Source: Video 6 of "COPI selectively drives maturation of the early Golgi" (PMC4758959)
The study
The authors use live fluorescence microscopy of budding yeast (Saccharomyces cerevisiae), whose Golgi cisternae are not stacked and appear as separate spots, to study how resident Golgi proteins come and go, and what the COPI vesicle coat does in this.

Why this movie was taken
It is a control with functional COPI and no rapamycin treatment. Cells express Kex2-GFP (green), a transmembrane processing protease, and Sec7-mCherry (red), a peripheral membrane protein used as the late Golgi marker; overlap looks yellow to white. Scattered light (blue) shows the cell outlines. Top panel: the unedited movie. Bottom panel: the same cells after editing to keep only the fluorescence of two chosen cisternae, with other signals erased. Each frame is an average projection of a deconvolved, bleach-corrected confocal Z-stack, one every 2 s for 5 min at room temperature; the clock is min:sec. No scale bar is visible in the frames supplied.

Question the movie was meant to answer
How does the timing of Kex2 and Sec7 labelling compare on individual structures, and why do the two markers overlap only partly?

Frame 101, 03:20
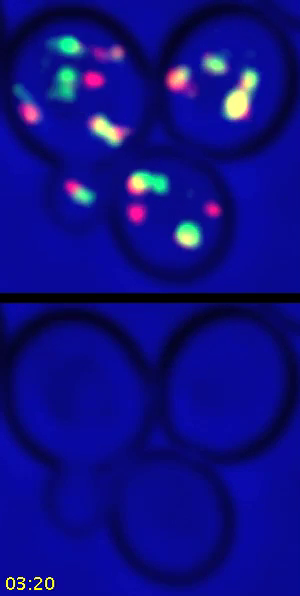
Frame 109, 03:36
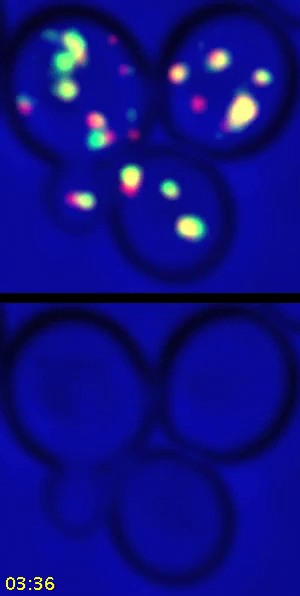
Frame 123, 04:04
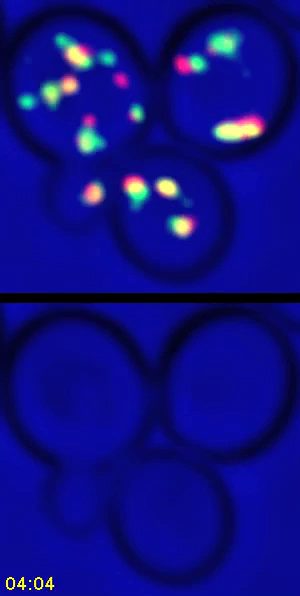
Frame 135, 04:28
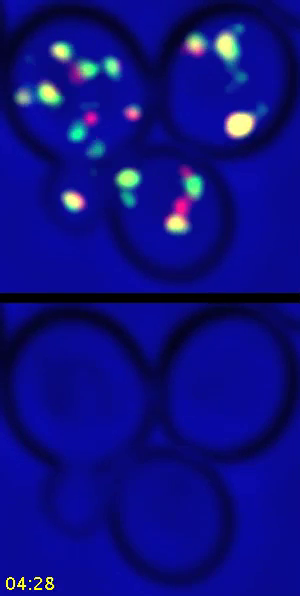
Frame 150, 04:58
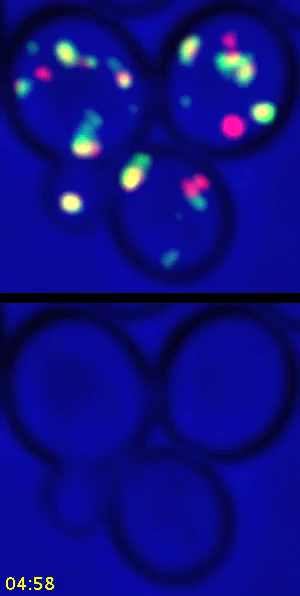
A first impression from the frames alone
A Kex2-rich extension may grow out of an aging cisterna and separate as the next young cisterna. Seen: the double-labelled cisterna has faint Kex2 membrane beside it at 04:28–04:32. A narrow Kex2 extension points from it toward the cell edge at 04:40. At 04:48 a bright elongated Kex2 body lies against a Sec7-dominated body. By 04:58 the two are apart: the parent is Sec7 alone and the new body carries Kex2 and is gaining Sec7. Established: Kex2 recycling is usually attributed to small clathrin-adaptor carriers. Inference: at least for large cisternae, Kex2 may also leave in bulk, by segregating into a domain that detaches and becomes the next cisterna. A younger cisterna that was already touching and filled through vesicles would look much the same.

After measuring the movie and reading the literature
Aging Golgi sac hands Kex2 to its neighbour
In one event, a large yeast Golgi compartment loses the enzyme Kex2 while a faint Kex2-bearing arm beside it swells within seconds into a separate younger compartment, but the movie cannot tell whether the arm budded from the old one or was a neighbour being filled.

First, what could not be tested: no photoconversion, depth-resolved or adaptor-loss data exist here, so whether the new body budded from the old one is open. No other movie gives an independent test: Video 7 is the same data, Video 8 has no Sec7, and Video 9, also without Sec7, was not looked at.

What is seen, in one measured event in one cell: a large body carrying both Kex2 and Sec7 has a faint Kex2 knob beside it at 04:26-04:28. A curved arm follows at 04:32-04:40. Two touching bodies are then seen, and a gap separates them by 04:50-04:52. The old body goes from at least 145k units of Kex2 to 5k while keeping Sec7. The partner rises from 3k to about 100k, most of it in about 6 s, and gains Sec7. The arm is more than blur: isolated bodies fall to zero by 7-9 px, whereas the arm carries 58-103 units at 13-14 px in frames 138, 140 and 141. Four similar exchanges were seen by eye, three more in this cell and one in the lower cell.

Several facts hold back the budding reading. Faint Kex2 lay near the parent earlier. The arm carried Sec7 at its tip at 04:38. Parent Kex2 still faded after the gap opened. Summed Kex2 was roughly level until separation and then dropped, but clipping forbids a balance. The projection hides gaps in depth.

Is local hand-over general? Nearby Kex2-only signal rose by more than 20k in about 17 of 35 automatically called loss events, against 0.20 of control windows; medians 18k and 1.6k. But the far ring gave about 16 of 35 (controls 0.30), far total Kex2 rose too, and near Sec7 rose slightly. A nearest-neighbour test showed no general pairing. I therefore claim no rule for the movie.

The source paper reports the Kex2-before-Sec7 order and postulates AP-1 vesicles from older to younger cisternae. Its Fig. 11 supplement 1 prints the 04:40 frame with the arm in view but points elsewhere. The nearest later paper shows segregated zones in one continuous cisterna, with contacts and separations; another captures Kex2 in vesicles.

My judgement (inference): a touching younger cisterna filled by the known short-range route 0.6; bulk detachment 0.2; brief bridge or fusion 0.15; projection chance 0.05. Photoconverting the parent's Kex2 would show whether the partner is filled from it; a resolved neck is needed to tell budding from vesicles.

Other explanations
1. Bulk departure: a Kex2-rich domain segregates, stays joined by a neck and detaches as the next cisterna. Probability about 0.2 (1 measured event). For: an arm brighter than blur allows, roughly level summed Kex2 until separation, an apparent pinching sequence. Against: Kex2 in the parent still fades at f147-148, after the gap; Sec7 at the arm's tip; Kex2 nearby beforehand. Membrane continuity is untested.
2. Transient fusion, tubule or contact between two separate cisternae. About 0.15. For: tubular connections between yeast cisternae are mentioned in print; bridge at f138-144. Against: no neck resolved.
3. Chance overlap in Z, Kex2 arriving from elsewhere (the upper Kex2 body touches at f145), or motion during the stack. About 0.05 as the whole story. Against: the arm is seen in many successive frames.
Bleaching, clipping and splicing do not create the event; clipping limits the sums.

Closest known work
Nearest: PMC6504898 (opened, passages): early and late markers segregate into zones of one continuous yeast cisterna, shown by live CLEM; cisternae often contact and separate, treated as possible temporary continuity. Left as new: one example of Kex2 leaving a Sec7 cisterna while an arm-linked partner fills and then separates.
- PMC4758959 (source, opened): same movie and the same older-to-younger recycling idea; no detaching arm described.
- PMC5047698 (opened, passages): domains in one cisterna and 'sometimes' tubular connections between yeast cisternae; early markers, no Kex2 hand-over.
- PMC6703704 (opened, passages): TGN zones segregate and clathrin/adaptor signals fragment into tubules and dots; no daughter cisterna.
- PMC12458367 (opened, passages): Kex2-containing vesicles captured at the bud neck; AP-1/Ent5 route. Favours the vesicle reading.
- PMC10950332 (opened, passages): marker separation within one cisterna.
- PMC11567898 (opened, passages): ARF1/clathrin compartments detach from the TGN in HeLa cells; different cell and cargo.

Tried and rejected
- Two scripts failed on a missing module and were redone.
- Nearest-neighbour test: Sec7-only spots within 20 px of a Kex2-only spot: right cell 0.19 against 0.05-0.20 in time-shifted frames; left cell 0.21 against 0.16-0.28; lower cell 0.10 against 0.08-0.33. No general pairing.
- First neighbour-gain test: neighbour gain >20k in 0.53 of losing windows and 0.27 of keeping windows, but boundaries between objects may move signal; several events had neighbour losses.
- Fixed-ring test: near Kex2-only gain in about 17 of 35 events, but the far ring gave about 16 of 35, so locality is not established.
- Mass conservation rejected as proof because of clipping.
- Blur rejected as the cause of the bridge.
- Video 8 could not settle direction.

